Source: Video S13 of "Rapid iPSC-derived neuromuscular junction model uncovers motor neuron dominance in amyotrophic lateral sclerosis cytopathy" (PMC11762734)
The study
The authors build human neuromuscular junction cultures by seeding thawed motor neurons, made from induced pluripotent stem cells (iPSCs), onto skeletal muscle cells also made from iPSCs. They use them to model amyotrophic lateral sclerosis (ALS), comparing SOD1-mutant cells with isogenic healthy cells.

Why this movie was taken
It is a functional test in a second SOD1 line pair. Motor neurons carrying SOD1 D90A (ALS) are cocultured with healthy isogenic SOD1 D90D muscle; Video S12 is the counterpart with D90D motor neurons. Imaging is bright-field, greyscale, with no fluorescent marker. There is one panel, labelled "Before CaCl2" and later "After CaCl2" at upper left. The methods give 30 s of recording, then CaCl2 to 25 mM final, then 30–60 s more. No clock or scale bar is visible in the supplied frames; culture age is probably day 12, but is not stated for this movie. The dark round bodies and patches are not identified.

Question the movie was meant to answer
Is there muscle movement in this coculture before and after CaCl2, and if so where and with what timing?

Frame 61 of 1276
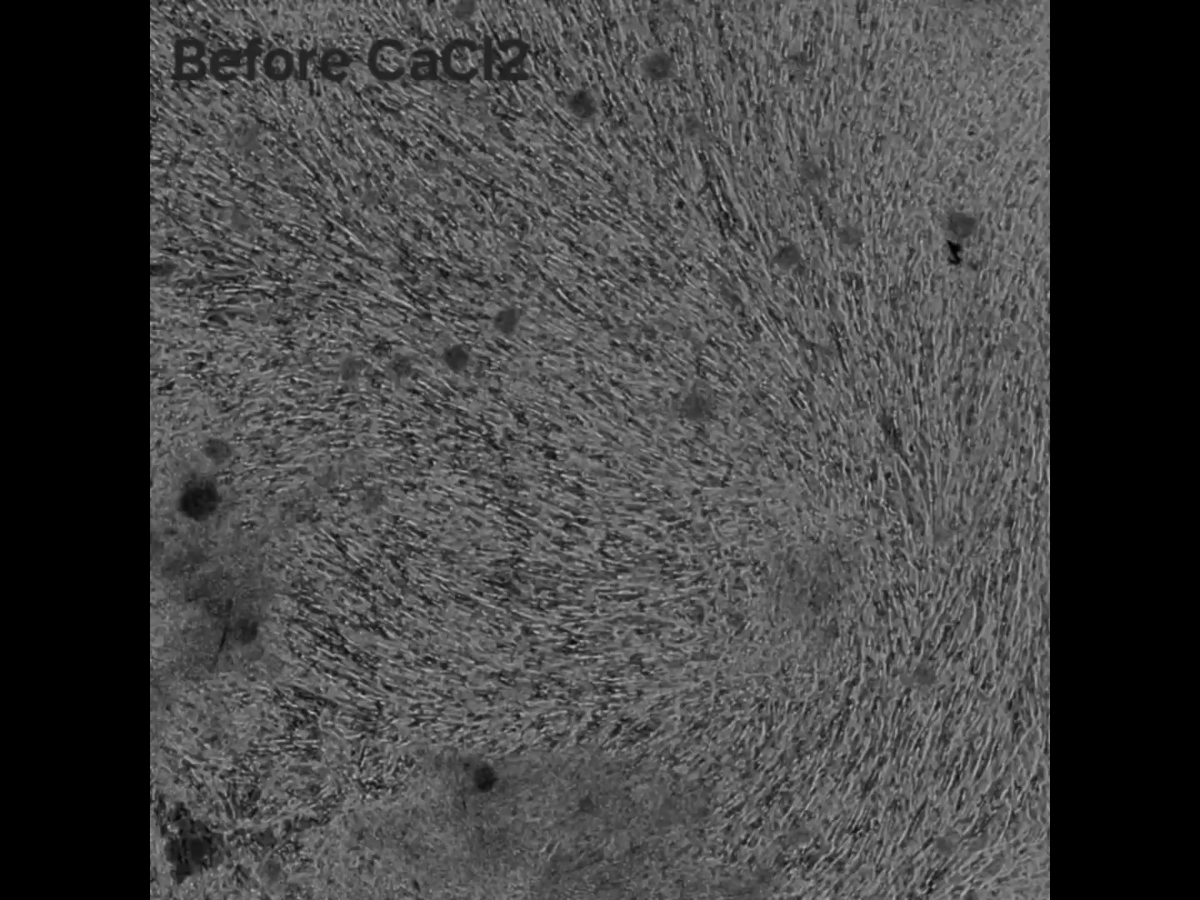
The culture is a dense sheet of human iPSC-derived skeletal muscle carrying motor neurons seeded on top. The muscle is healthy SOD1 D90D and the neurons carry SOD1 D90A, so the ALS mutation enters only through the neurons. At a working neuromuscular junction, a motor neuron spike opens presynaptic calcium channels and calcium entry releases acetylcholine. Nicotinic receptors then depolarise the muscle fibre, whose voltage sensors trigger calcium release from the sarcoplasmic reticulum, and the fibre shortens.

Raising CaCl2 to 25 mM should steepen the calcium gradient into the nerve terminals and could boost transmitter release. It is not a purely synaptic stimulus: so much calcium also bathes the muscle, and high divalent levels can dampen membrane excitability. Movement would therefore suggest transmission without proving it.

Before CaCl2, the elongated cells, probably mostly myotubes, lie side by side in curved domains whose orientation turns gradually across the sheet, so any shortening should pull along the local cell axis. Axons and junctions cannot be distinguished without labels, and the dark round bodies could be neuronal clusters or detached cells. The sheet looks largely continuous, but one still cannot show whether it is resting or twitching spontaneously.

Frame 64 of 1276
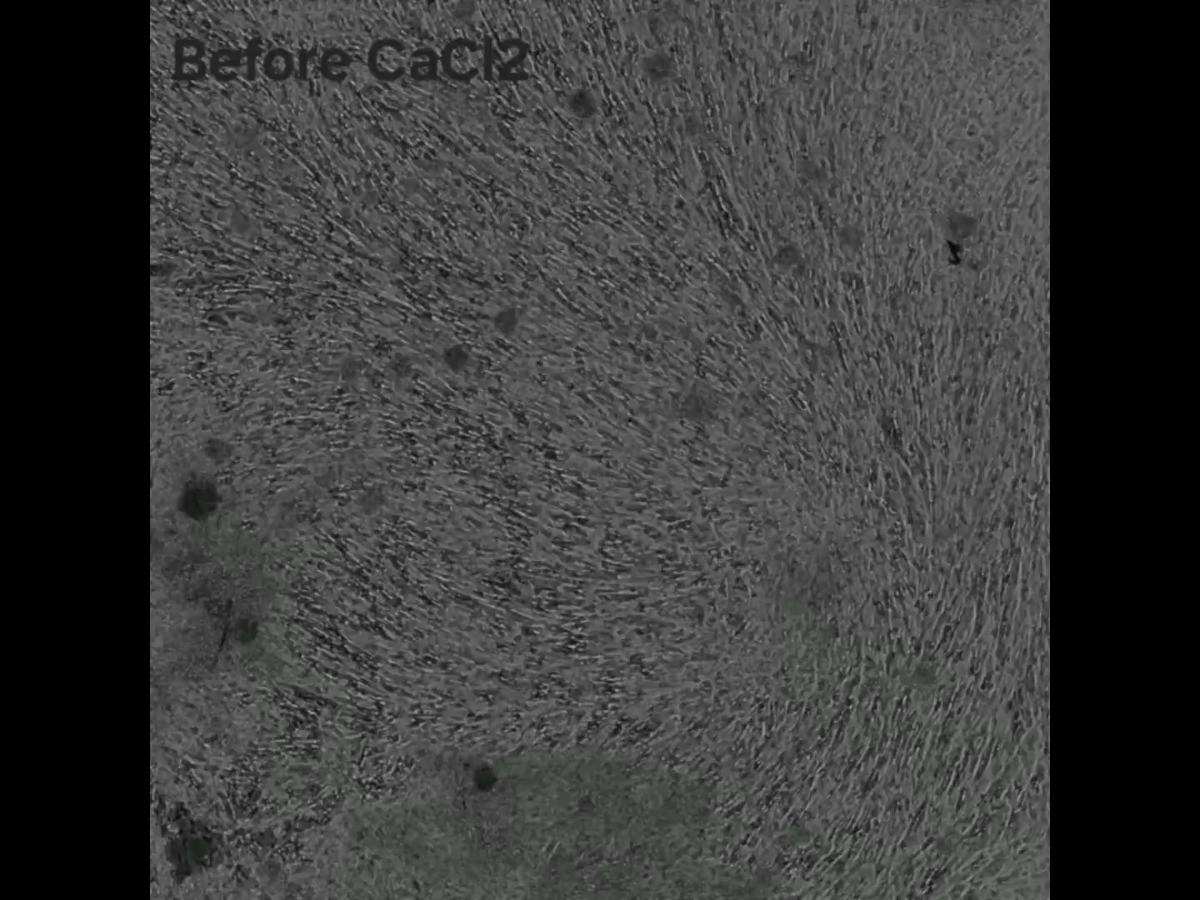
The muscle sheet shows no visible shortening over these three frames, still before CaCl2. A contracting group of myotubes would pull along its own axis and drag its neighbours, but the aligned cells and the dark bodies resting among them keep their positions in every domain, including around the dark patches. The whole field dims together, which points to illumination or video encoding rather than a tissue response.

This quiet is compatible with motor neurons that are not firing, with firing that fails to bring the muscle to threshold, or with fibres that depolarise but produce too little force to shift the sheet. Bright-field imaging cannot separate these, because it reports movement and not spikes or calcium. The interval is also probably only a fraction of a second, so it could easily fall between spontaneous twitches. It does not yet establish a silent baseline or say anything about the effect of D90A in the neurons.

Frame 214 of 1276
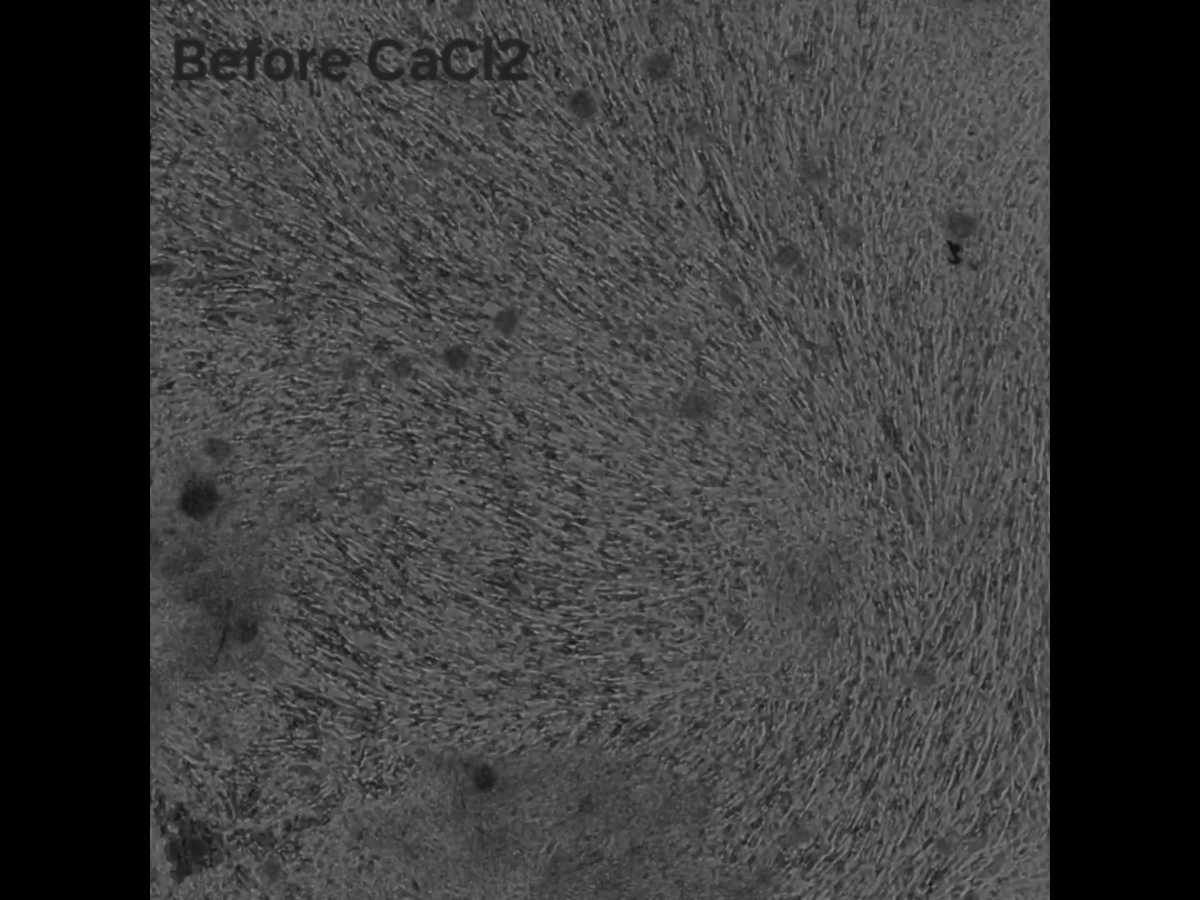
The muscle sheet still shows no contraction before CaCl2, now over 150 frames, probably several seconds. The aligned cells keep their spacing and direction, and no group of them jumps and recoils at any point, so large twitches are absent and not merely missed. The dark bodies in the open sheet, which would be carried along if the fibres beneath pulled, stay put.

The only drift is beside the large dark patch, where the bodies and nearby cells creep by less than a thousandth of the width of the view. This is far too slow for a twitch and is probably thermal or mechanical settling, or a small optical drift.

The D90A motor neurons are therefore not driving visible contraction at baseline. Whether they are silent, release too little acetylcholine or act on muscle too immature to move visibly remains open, and this baseline quiet alone cannot be assigned to the mutation.

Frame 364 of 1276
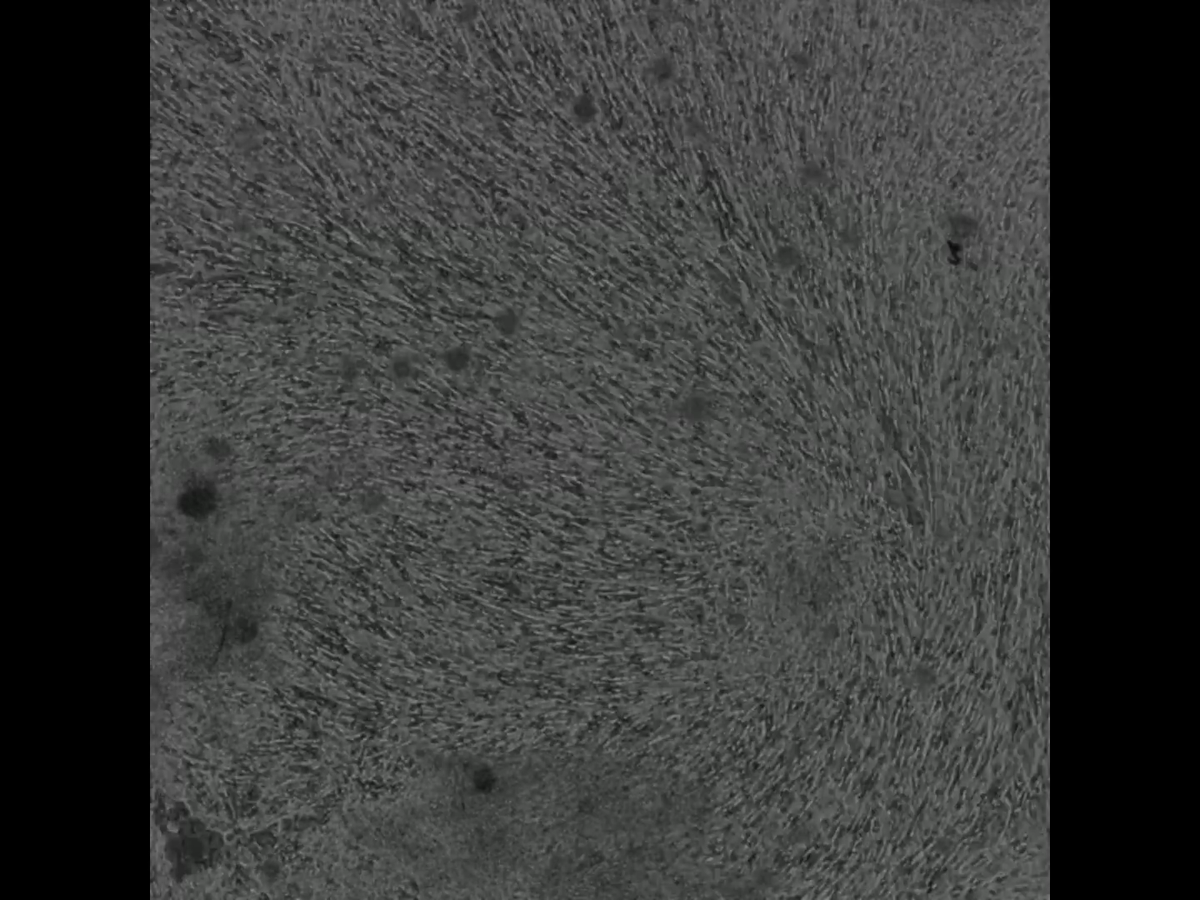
The culture is probably first disturbed by the CaCl2 addition here, while the muscle itself does not contract. Until about frame 352 the sheet stays as still as before, apart from the same slight creep beside the large dark patch. The "Before" label goes at about frame 300. Then, within three frames, a dark arc flanked by bright bands sweeps across domains whose fibres run in different directions, washing out cell texture while the dark bodies under it sharpen. Three frames later it has gone.

No group of shortening myotubes would draw one smooth arc across unrelated fibre axes. A liquid surface bent by a pipette tip or by added fluid would, which makes this the first sign that calcium is being delivered, although no label confirms it.

By the current frame the fibres are back in their curved layout with slightly different contrast, and the small, unequal shifts of some bodies fit light bent by a still unsettled surface. The cells may not yet sense 25 mM calcium, so neither transmission nor its absence can be read from this moment.

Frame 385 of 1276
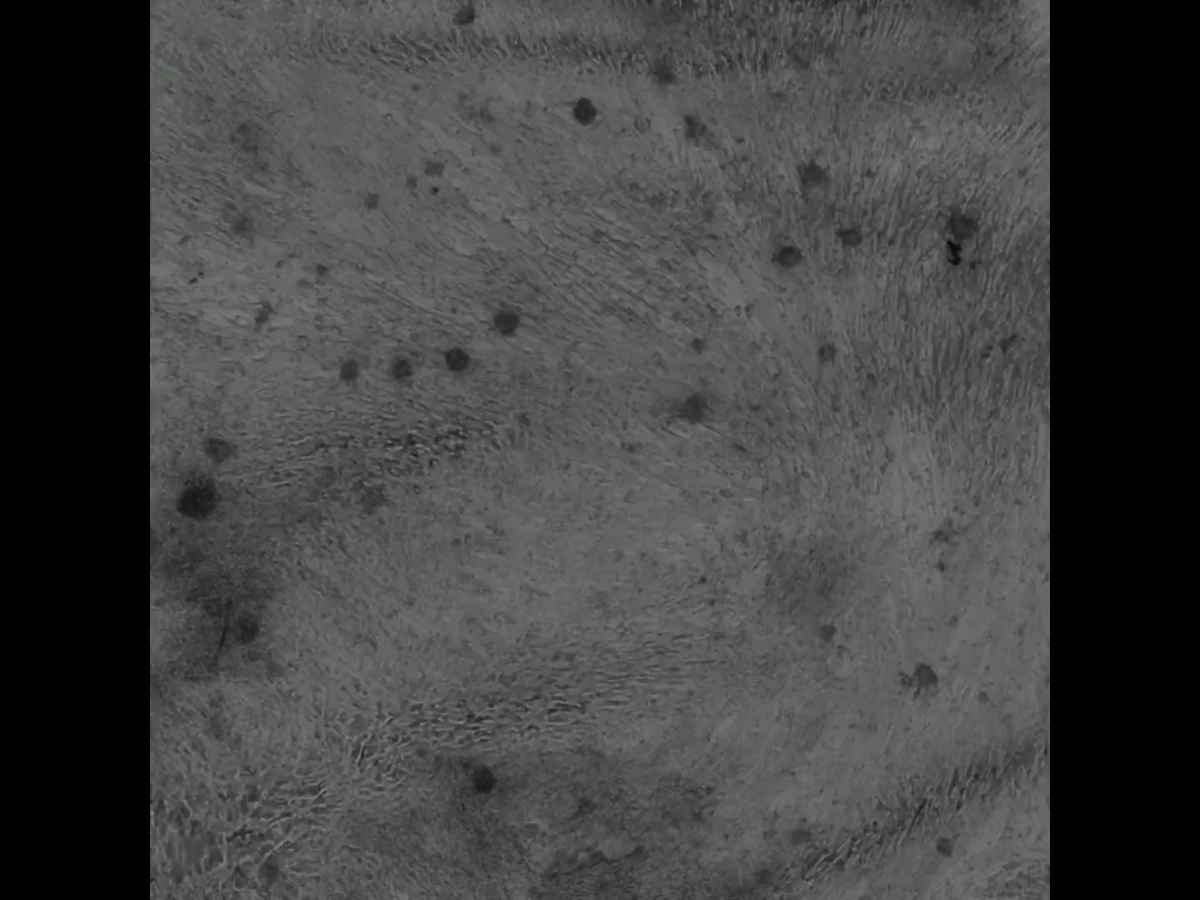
The muscle sheet probably has not contracted here. Between two closely spaced frames, the contrast of its aligned cells collapses across most of the field and survives only in curved bands, while the dark bodies sharpen without moving. If myotubes had shortened enough to alter the whole sheet, they should have dragged these bodies along the local cell axes. A ripple or new curvature in the medium would redirect light through unmoved cells, and CaCl2 being added is the likeliest cause, though no label confirms it.

Weaker ripples precede this. A pale band near the dark patches comes and goes, then a pale arched band crosses several domains of different orientation. A patch of muscle where domains converge darkens and recovers within three frames either way, while the fibres in and around it keep their places. The arched band is too smooth and too wide for local excitation, and the patch darkens without shortening, so optical ripples are now much likelier than twitches.

If calcium has just arrived, it may still be mixing unevenly, so nerve terminals and fibres need not yet sense 25 mM, and no synaptic response can be claimed.

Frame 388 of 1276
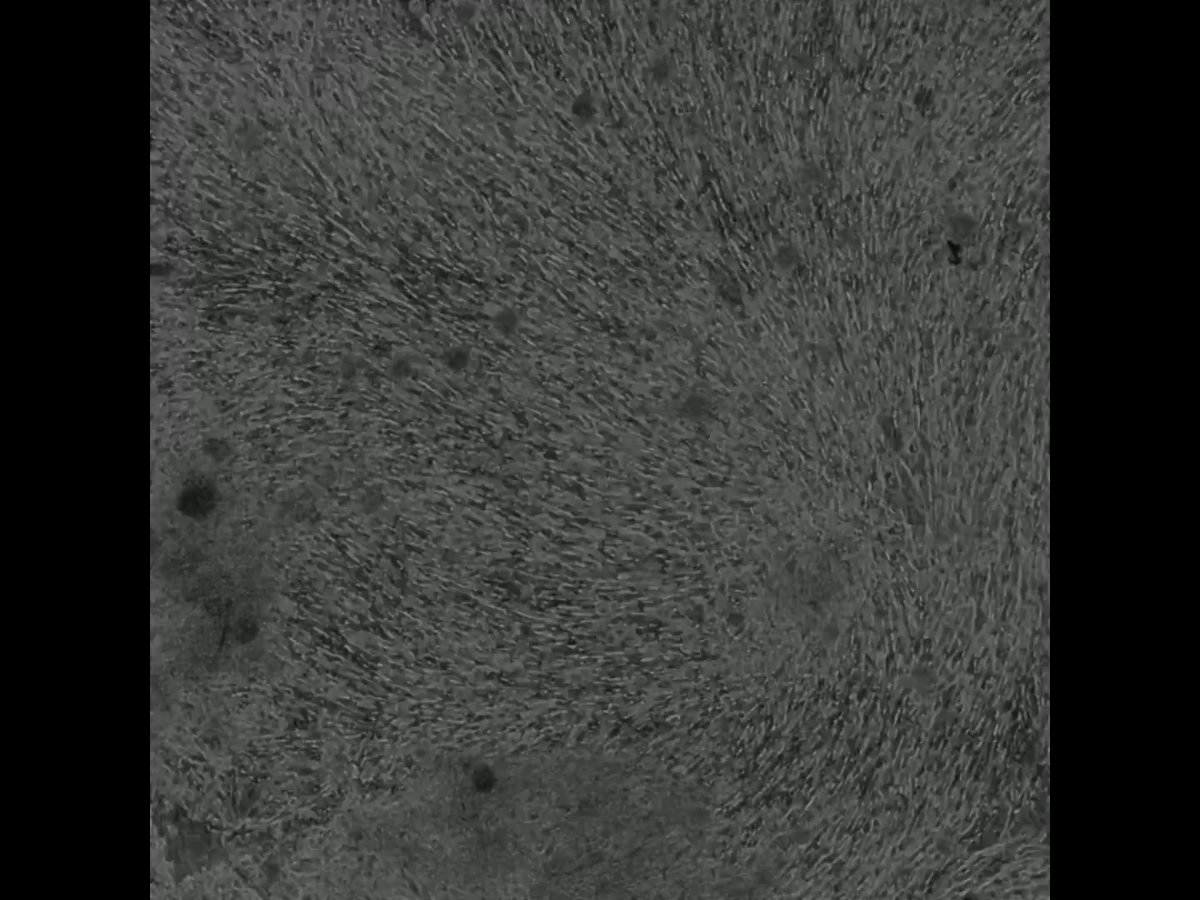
The muscle sheet probably did not contract and relax here. Its cell texture returns across nearly every domain within three frames, with the earlier curved layout, while most dark bodies fade again almost in place. At any ordinary video rate, this is probably about a tenth of a second. Cultured human myotubes generally take longer to relax, and a twitch this broad should have dragged the bodies along the fibres. The reversal strengthens the earlier reading that a ripple in the medium bent the light through cells that had barely moved.

Several dark shapes stand out more strongly than before. The one at the edge of the view and the elongated one among the fibres were already faintly visible in the baseline, so they are features of the culture seen with more contrast. One body among the fanned fibres was not evident earlier and could have been revealed by the altered light or carried in by fluid.

No "After" label confirms that CaCl2 has arrived. Any small twitch would be masked by this disturbance, so neither nerve-driven contraction nor its absence can be read from this interval.

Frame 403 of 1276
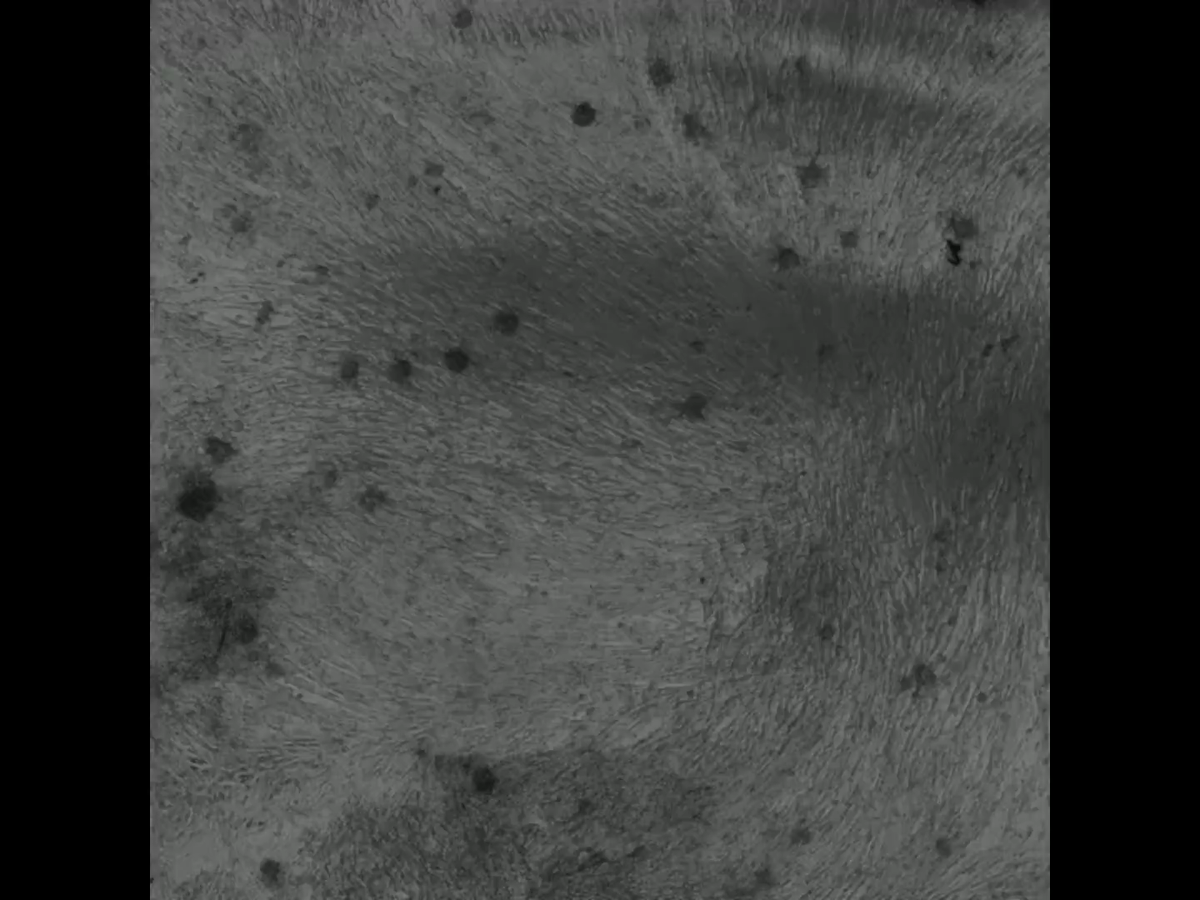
The muscle sheet probably goes through another optical disturbance here, not a contraction. Its cell texture stays strong and holds its layout for most of the interval, then flattens within three frames as broad shaded bands cross domains whose fibres run in different directions. The dark bodies sharpen again almost in place, whereas shortening myotubes should drag them along the fibre axis. Recurring ripples in the medium fit best, consistent with CaCl2 being added, though still no label confirms it.

The patch where domains converge darkens in steps before the disturbance, as the sheet's overall contrast rises. It has already darkened and recovered in this way once, and the fibres elsewhere barely shift as it does so, so a change in how light reaches it is likelier than local shortening or bunching.

The dark body among the fanned fibres stays fixed until the disturbance hides it, so it is not drifting in the fluid.

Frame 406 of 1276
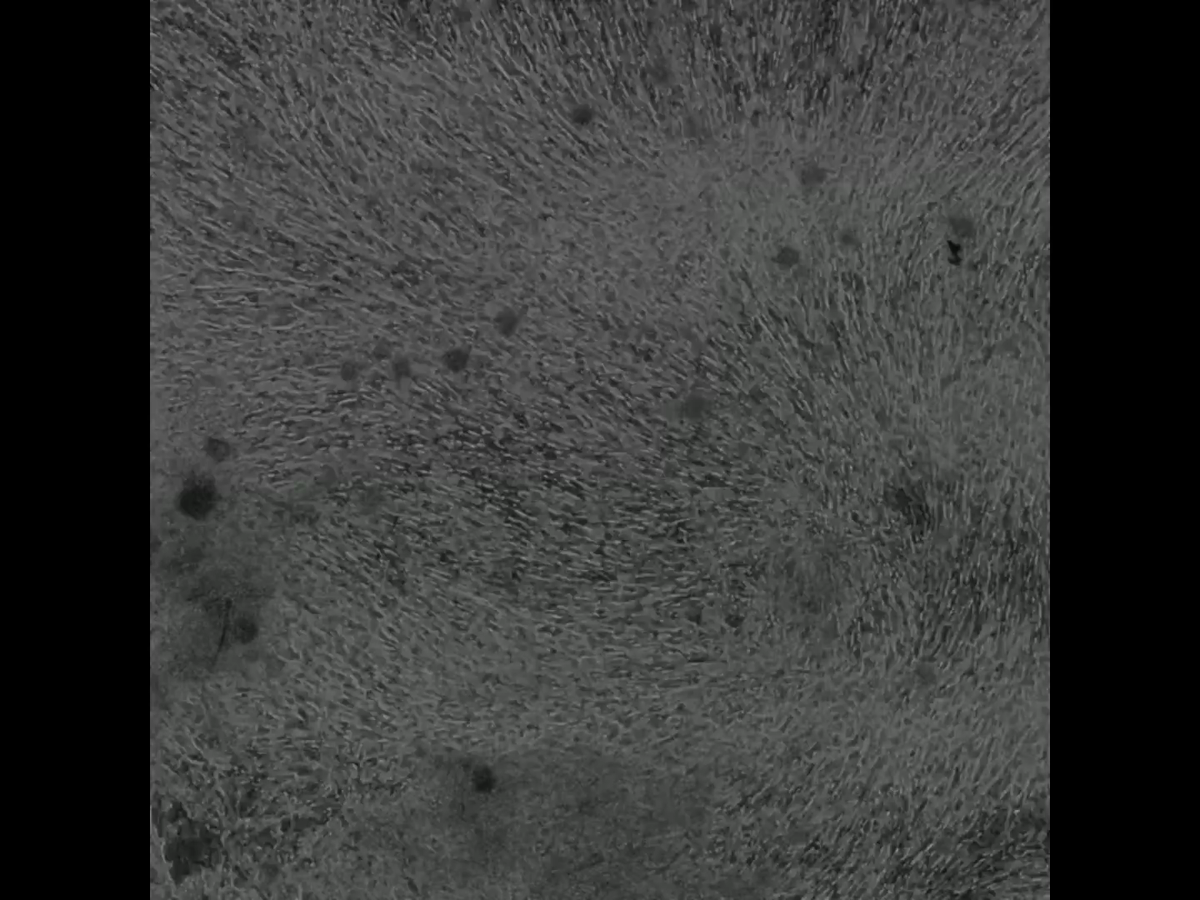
The muscle sheet probably did not contract here either. Within three frames its aligned cells regain texture in most domains, with the same curved layout, although one fan-shaped region stays pale. Most dark bodies blur or fade in place instead of being dragged along the fibres. This repeats the earlier reversal and is probably too fast for cultured myotubes relaxing from a twitch. The pale region crosses fibres of different directions, as a wave on the medium would. The sheet and the bodies keep trading contrast, which suggests that many bodies lie at a different height, probably above the fibres.

A dark patch stands out among the fibres where domains converge, smaller than just before the disturbance. Its size changes with the light while the fibres hold their layout, which weakens the case for a local twitch there, though shortening of a few fibres cannot be excluded. Without the "After" label, calcium exposure remains unconfirmed.

